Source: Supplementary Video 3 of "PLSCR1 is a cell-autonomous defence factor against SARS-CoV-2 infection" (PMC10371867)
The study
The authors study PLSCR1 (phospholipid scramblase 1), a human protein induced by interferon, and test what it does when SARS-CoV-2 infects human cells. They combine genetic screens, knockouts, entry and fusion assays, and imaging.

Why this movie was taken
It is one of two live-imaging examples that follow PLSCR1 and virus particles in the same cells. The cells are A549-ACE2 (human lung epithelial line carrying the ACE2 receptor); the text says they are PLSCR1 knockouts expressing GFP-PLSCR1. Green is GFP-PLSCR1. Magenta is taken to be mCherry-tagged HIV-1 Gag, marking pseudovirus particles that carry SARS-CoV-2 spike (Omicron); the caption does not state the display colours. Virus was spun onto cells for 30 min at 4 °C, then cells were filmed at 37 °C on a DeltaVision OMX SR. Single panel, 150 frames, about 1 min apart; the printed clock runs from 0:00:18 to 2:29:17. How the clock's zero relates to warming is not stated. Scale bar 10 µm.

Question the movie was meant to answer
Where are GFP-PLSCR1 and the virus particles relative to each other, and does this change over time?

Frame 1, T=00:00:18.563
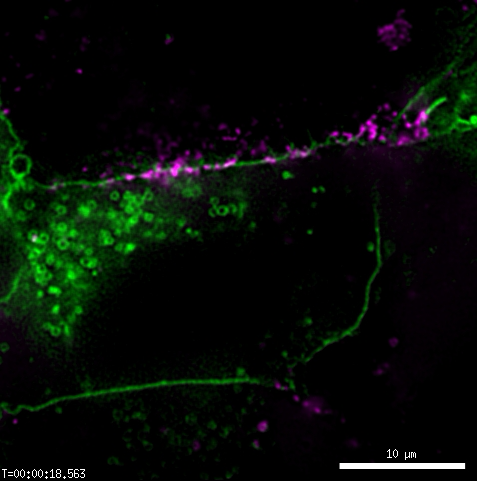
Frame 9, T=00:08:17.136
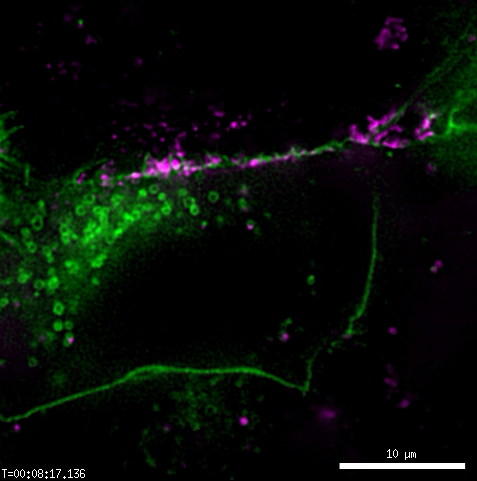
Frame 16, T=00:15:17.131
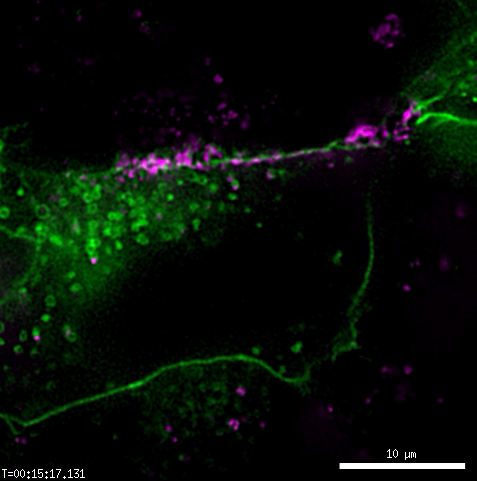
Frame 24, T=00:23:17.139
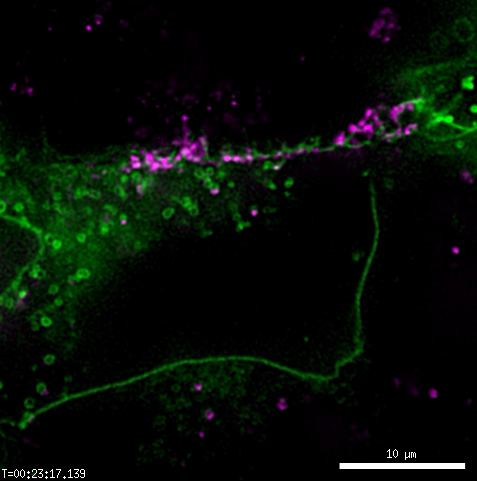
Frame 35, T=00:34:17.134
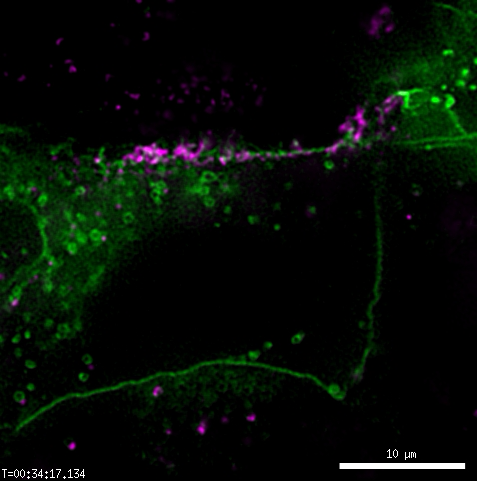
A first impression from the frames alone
Loaded vesicles hold steady after about 80 minutes while empty ones become scarce, so Gag cargo looks long-lived. Seen: according to the running notes, Gag-bearing rings plateau while the share carrying Gag rises from about 7% to over a third. Inference: Gag may persist because particles do not fuse and are slowly degraded, because Gag stays visible after fusion, or because uptake and loss balance. Empty rings could also be lost from the plane or turned over. In cells expressing an entry-restricting protein, prolonged retention of intact particles in PLSCR1 endosomes would be the expected sign of a fusion block, but Gag alone cannot show it.

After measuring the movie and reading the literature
One cell's virus-loaded vesicle share levels off
In one filmed cell (1 of 2 movies robustly) the share of PLSCR1-coated vesicles carrying virus-core signal roughly triples in the first 75-90 minutes and then levels off, but the loss of empty vesicles comes mostly from the vesicle-rich part of the cell leaving the imaged area, and how long any vesicle keeps its cargo cannot be measured.

What the film cannot do comes first. Vesicles move too far at one frame per minute to follow (17% of loaded vesicles have a loaded neighbour within half a micrometre one frame later), so cargo lifetime is unmeasured. No film of PLSCR1-null cells, spike-less particles or a fusion reporter exists among the movies.

In the one central cell of Video 3, the share of PLSCR1 vesicles carrying Gag rises from about 8% to 22-24% by 75-90 minutes, against 1-5% at displaced positions. The gain, +0.14 (95% 0.11 to 0.18), survives a stricter Gag threshold and changes of the mask. Afterwards the share is flat, with a mild fall not excluded (-0.026, -0.060 to 0.006). The reader's "over a third" holds only in a right-hand window.

The other half, steady loaded vesicles and vanishing empties, is mostly framing. Loaded counts drop from 11.6 to 7.1 after frame 80. Empties fall from the first frame, almost wholly on the left, where the dark, vesicle-poor area spreads from 26% to 64% of the window. Per area of cytoplasm they stay at 1.5-1.8 until a drop to 1.27 in the last bin, which counts somewhat for real loss. In the right window they fall until about frame 60, then rise from 6.5 to 9.5 after frame 80. Dimming to half costs a fifth of detections, so fading contributes.

Video 4 does not repeat it robustly. A moving cell mask gives a weak rise (+0.027), but a fixed area gives no rise by frame 90 and a late one instead; the whole frame is flat. Empties there follow the mask: they increase in the growing mask but in the fixed area fall early and then hold at about 25-32. So the levelling curve is 1 of 2 movies.

The cause of the plateau is untested. Held particles, slow Gag decay and balanced uptake all fit; surface Gag remains plentiful, and loaded and empty vesicles travel in mixed clusters through one plane.

The source shows this movie at four times without counts. It supports a fusion block by other assays: increased fusion in knockouts and vesicular nucleocapsid in 76% of control cells versus dispersal in nearly 80% of knockouts. The nearest precedent I opened, on IFITM3, reports Gag-mCherry influenza pseudoviruses increasingly in IFITM3 vesicles, with a fusion reporter.

Verdict: an ordinary uptake curve in one cell; scarcity of empties is mostly field of view. Low interest.

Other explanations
1. PLSCR1 holds particles unfused. For: the paper's fusion and nucleocapsid assays. Against as a reading of this film: no dwell times, no release reporter, no PLSCR1-null film. Not excluded; about 7%.
2. Gag-mCherry stays visible regardless of PLSCR1 and decays slowly. Gag spots also persist in GFP-dim neighbours (bottom cell 2.2 to 6.1, top cell 8.0 to 10.9 with a peak of 18.8, right cell 0.6-4.9). Weak: depth and expression unknown, spots may be on the surface. About 40% as a contributor.
3. Balanced uptake and loss; surface Gag is still abundant at the end (band mean 17.2 to 12.7). About 45% as a contributor; not separable from 2.
4. Real loss of empty vesicles after 80 min. For: last-bin density drop. Against: right-window rise, and empties holding at about 25-32 in Video 4's fixed area after frame 60. About 12%.
5. Detection artefact. Chance overlap is 1-5%; the rise survives three green thresholds, a stricter Gag threshold and mask changes. About 5% for the main movie.
6. Vesicles moving between regions or planes produce the rise. Main movie: it appears in the whole mask and the right window. Video 4: the result depends on the area chosen. About 15%.

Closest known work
Nearest opened: PMC6347298 (passages). A549 cells, Gag-mCherry pseudoviruses bound in the cold and warmed; influenza pseudoviruses increasingly colocalise with fluorescent IFITM3 vesicles over 0-60 min and are described as trapped. Same design and similar rise; differs in protein, glycoprotein, denominator (share of particles, not of vesicles), fixed samples for counts, and has a fusion reporter. Left as new: only a levelling share of PLSCR1 vesicles with Gag in one cell.
PMC10371867 (source, opened): same movie; vesicular nucleocapsid with versus without PLSCR1 at fixed time.
PMC11486371 (passages): PLSCR1 restricts spike-mediated endosomal entry, no ACE2 surface effect; no such loading data in those passages.
PMC11359012 (passages): live SARS-CoV-2 VLP internalisation and acidification in minutes; no PLSCR1 in those passages.
PMC3974867 (abstract opening only): IFITM3 spares lipid mixing, blocks content release.
PMC11915802 (abstract opening and title only): PLSCR1 lowers surface ACE2, a competing mechanism.

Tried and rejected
My earlier claims that Video 4 repeats the rise and that its empties increase: withdrawn, because the mask grew 1.48-fold and the fixed area gives neither. Ring-template detectors missed many rings; replaced by blob detection. A combined script gave no output; rerun as checks. Nearest-neighbour tracking for dwell times: not possible. Whole-frame counting in Video 4 includes membranes and clock text, though it too showed no rise. GFP-dim neighbours as a control: depth and expression unknown. Bleaching as sole cause of lost empties: synthetic dimming too weak. Searches for a PLSCR1 loading time course found none.

